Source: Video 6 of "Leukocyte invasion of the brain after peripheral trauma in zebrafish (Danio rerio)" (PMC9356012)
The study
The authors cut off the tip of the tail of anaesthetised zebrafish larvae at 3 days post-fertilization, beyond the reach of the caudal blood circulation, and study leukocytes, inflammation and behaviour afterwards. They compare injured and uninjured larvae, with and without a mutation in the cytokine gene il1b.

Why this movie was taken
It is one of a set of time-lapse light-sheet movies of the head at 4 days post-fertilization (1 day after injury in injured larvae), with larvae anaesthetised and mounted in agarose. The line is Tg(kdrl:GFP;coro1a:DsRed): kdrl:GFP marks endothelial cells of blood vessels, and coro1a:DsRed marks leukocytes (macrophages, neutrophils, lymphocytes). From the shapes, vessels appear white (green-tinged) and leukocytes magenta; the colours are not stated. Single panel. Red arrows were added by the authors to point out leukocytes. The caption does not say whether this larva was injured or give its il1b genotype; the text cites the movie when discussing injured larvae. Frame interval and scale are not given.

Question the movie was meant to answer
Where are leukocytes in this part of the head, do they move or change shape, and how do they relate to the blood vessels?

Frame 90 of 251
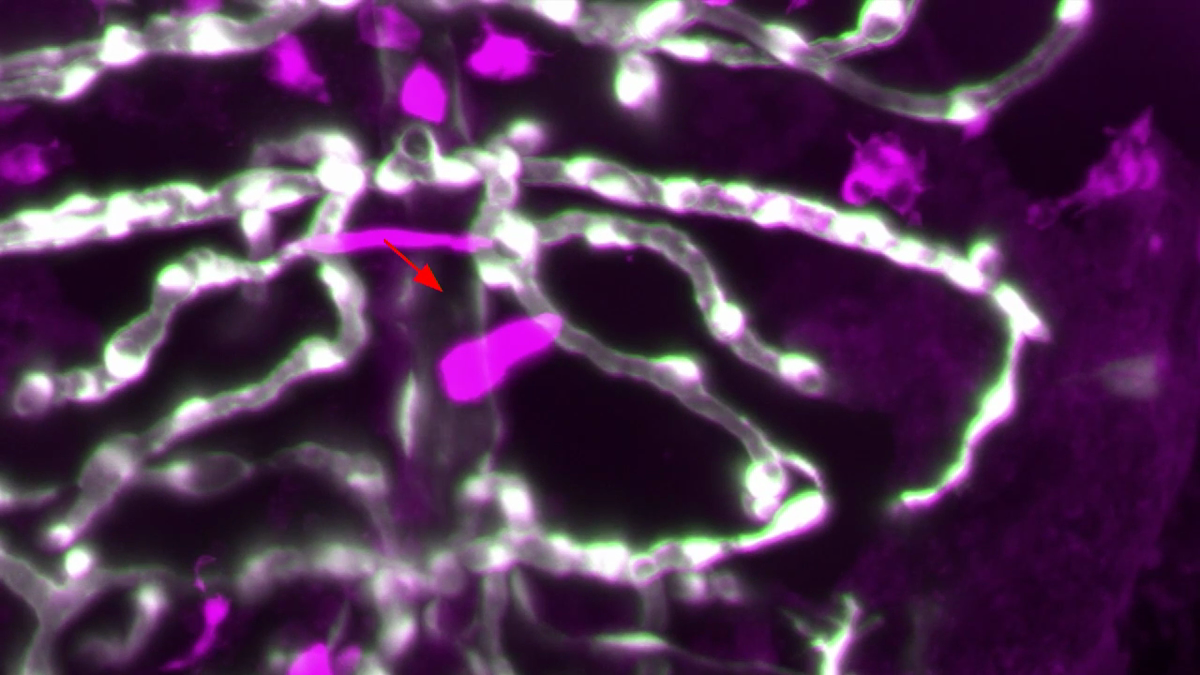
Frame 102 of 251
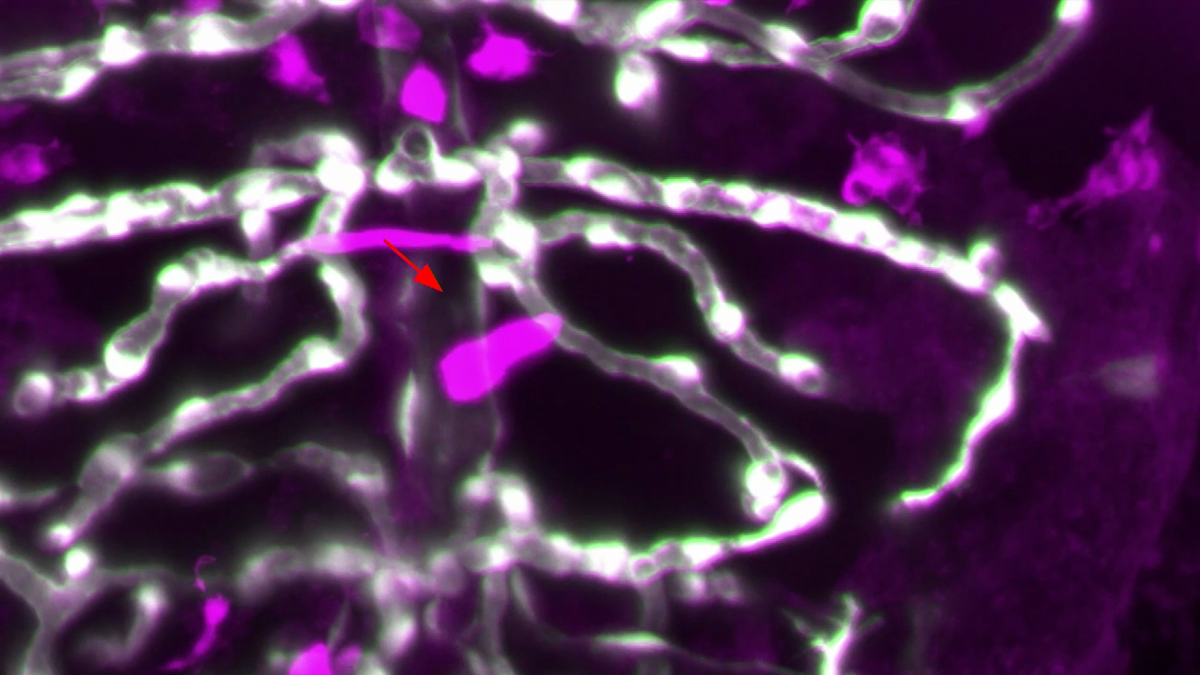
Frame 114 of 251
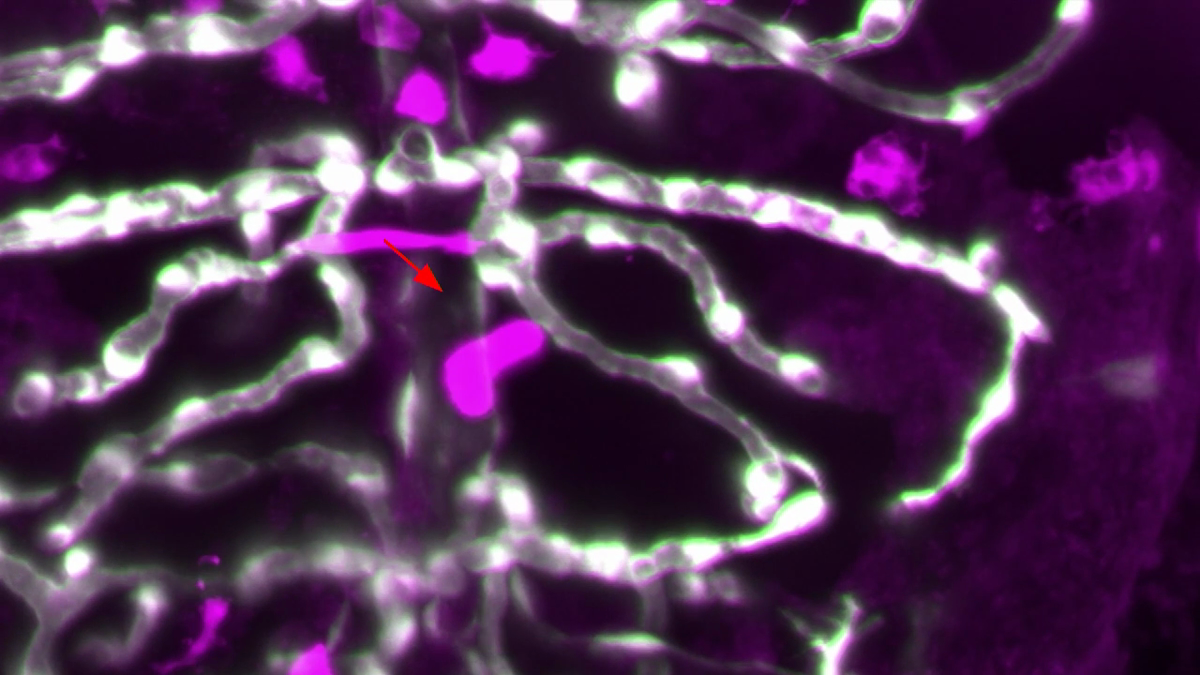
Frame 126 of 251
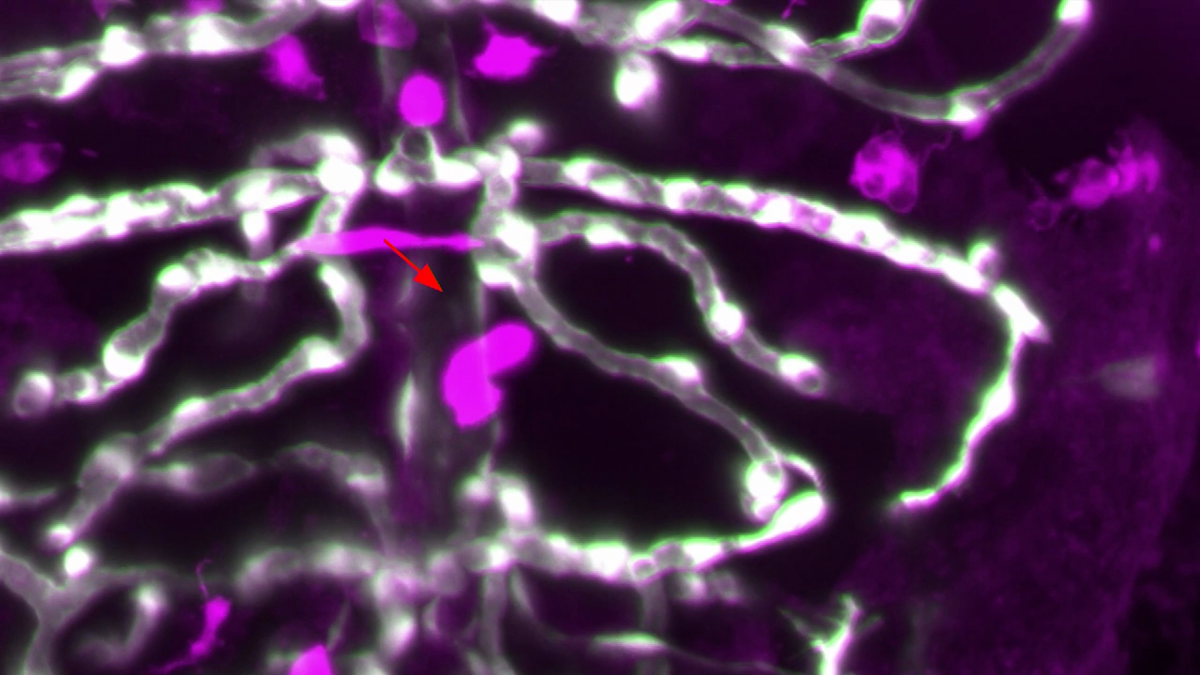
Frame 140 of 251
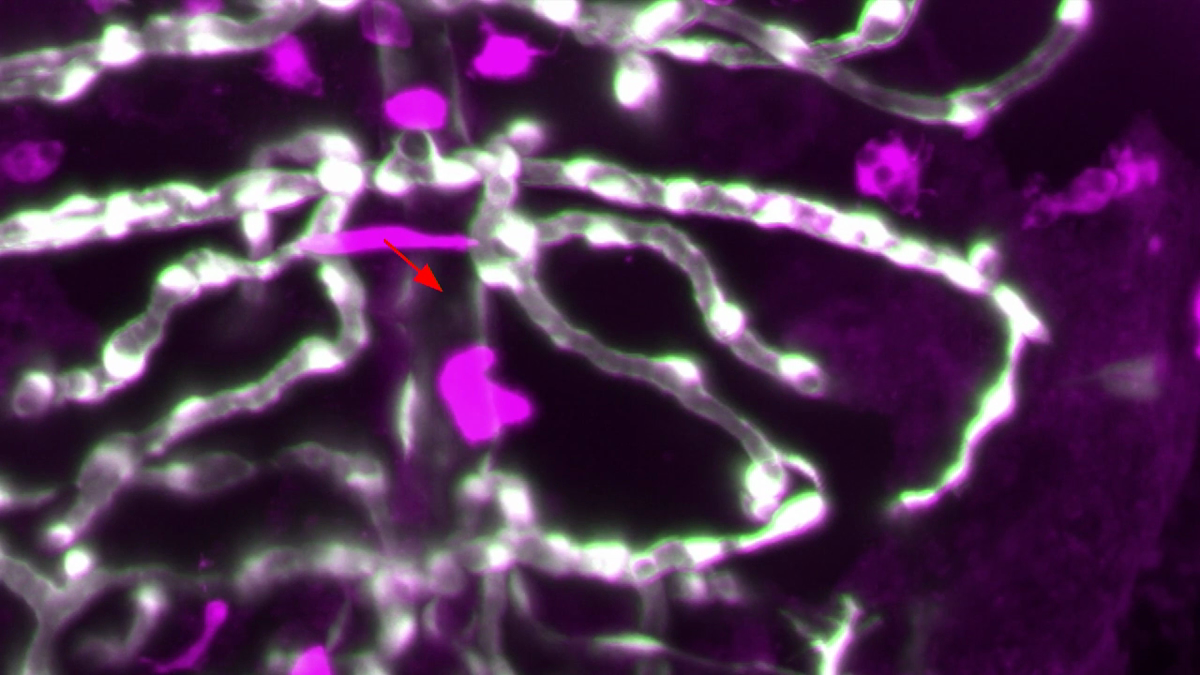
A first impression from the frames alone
A leukocyte moves onto the midline vessel, turns along it, then leaves through a new lobe made outside the margin. Seen: the cell pushes a broad front over the margin (79-102), bends so that the front lies along the vessel (108-126), grows a second lobe outside the margin while the old rear shrinks (129-151), briefly swells the old rear again (158-177), then moves out through the new lobe and detaches (190-215). It does not retrace its path, because it leaves into a different gap from the one it came from. Established: competing actin protrusions commonly steer crawling leukocytes. Inference: it either patrols the outer surface of the vessel and is redirected there, or briefly enters and leaves the lumen. No narrow waist appears at the margin at any distinct time point, which favours the outside, but a projection cannot settle depth. The turn at the wall is a decision step that the background does not explain.

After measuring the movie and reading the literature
Immune cell overlaps midline vessel and turns away
In one injured fish larva, one crawling immune cell spreads across the outline of a midline blood vessel in a flattened image, forms two lobes and backs out through the newer one; whether it touched the vessel is unknown.

First, what cannot be tested. Whether this cell touches the vessel, lies above or below it, or was ever in the lumen needs the original z-stack. What is confirmed is one event in one cell of one larva.

The event is real. A smooth leukocyte spreads over the edge of the broad midline vessel, bends, puts out a second lobe to the right of the edge and leaves through it. The movie holds only about 21 distinct images, each repeated for about 12 frames. Drift is below 1 px by then, and Video 5, a wider view of the same larva, shows the same shapes.

The fraction of cell area overlapping the vessel outline rises from 0.10 to 0.72 and falls to zero, while total area stays at 4600-5240 px: redistribution between lobes of one cell, not fusion. The cell does not leave into a new gap relative to its position just before the overlap grew; at frames 70-76 it already lay mostly in the lower gap.

Nothing suggests entry into the vessel. At 7 of 7 time points (frames 108-183) the cell is no narrower along the margin than on its smaller side, and the margin shows no consistent bulge, staying within about 5 px. This test is crude and has no positive control. The authors say no leukocyte entered or left vessels. I put extravascular crawling at 0.8 and brief lumen entry at 0.07.

Whether the vessel steers the cell is untested, and I put it at 0.3. The vessel line stays continuous through the cell without a usable depth cue. A cell passing above or below could turn in the same way. The cell earlier crossed a branch without stopping, and the arrowed cell in Video 7 crosses a vessel line without an obvious two-lobed turn; both weigh against a general response to vessels.

The source paper plots this cell. Fig. 4d, second row, gives five stills from an injured larva, two with the cell across the vessel outline. The lobe switch is neither shown nor described in the passages read.

The behaviour is of a known kind: neutrophil-like cells at an obstacle split their front and retract one arm, and zebrafish leukocytes form new fronts from the side or rear. Only the setting is left as new. There is no independent repeat: whole-head movies were merely sampled.

A side measurement, brighter margin where the cell had dwelt, has a counterexample row (1.42 without dwell) and is not relied on.

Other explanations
1. The cell lies at another depth and only overlaps the vessel in projection, so the vessel has no role: about 0.5 (compatible with extravascular crawling). For: the green line stays continuous through the cell, and wall brightness under it (about 40-51) is close to its value before arrival (about 45-47); the cell crossed a branch earlier without stopping. Against: the chord along the margin lengthens from 39 to 87 px, as contact would predict, though free turning would look the same.
2. Brief entry into the lumen and exit: about 0.07. Against: no waist, no bulge, not swept off by flow. A coarse interval could hide a fast crossing, and an adherent cell need not be swept away.
3. Two cells merging or separating: about 0.03. Against: one main object of steady area throughout.
4. Drift, focus or splice artefact: under 0.03. Drift is under 1 px after frame 79; Video 5 shows the same shapes, though it comes from the same recording and cannot exclude acquisition faults.
5. Chance reversal by an exploring cell: compatible with all data; with 1 event it cannot be separated from a wall-guided turn.

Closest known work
Nearest, PMC10150694 (opened, passages): HL60 neutrophil-like cells split their front at an obstacle in microchannels, the fronts compete, one retracts; it also cites in vivo imaging in zebrafish and mice of neutrophils splitting their leading edge at barriers. Same: two fronts, then retraction of one. Differs: confined channels and a known obstacle; here no proven barrier and unknown cell type. What is left as new is only the setting: one leukocyte beside a midline brain vessel in an injured larva.
PMC9225946 (opened, passages): zebrafish leukocytes in vivo; a search phase with turning, and some cells form a new leading edge from side or rear. Differs: wound-gradient context.
PMC12757058 (search abstract only): protrusion competition with seesaw oscillations in macrophages and endothelial cells on hexagonal networks.
PMC8651297 (search abstract only): microglial precursors use hyaloid vessels as a pathway into the zebrafish eye.
PMC9672103 (search abstract only): abluminal neutrophil motility along pericyte processes.
PMC9356012 (source, opened): the same cell's path, described as independent of vessels.

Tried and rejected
1. Green-channel loss under the cell as a depth cue. A check suggested the column is dimmed beneath the cell (54 to 36) and the bright branch is not (119 to 116). Checks showed the wall was already dim before arrival and brightened later, so the wall gives no occlusion evidence. Haze under the top cell also shows a modest loss (about 30 to 23), so this is not specific.
2. Template matching of Video 5 to Video 6 failed (best 0.36). The match rests on visibly identical vessels and cell shapes.
3. A first segmentation cut off at x=470 clipped the cell; redone with a wider window.
4. My first draft said the margin moved 2 px or less; the row values in a check range over up to about 5 px, so that was too tight.
5. Speed in physical units was not attempted: neither scale nor time unit is secure.

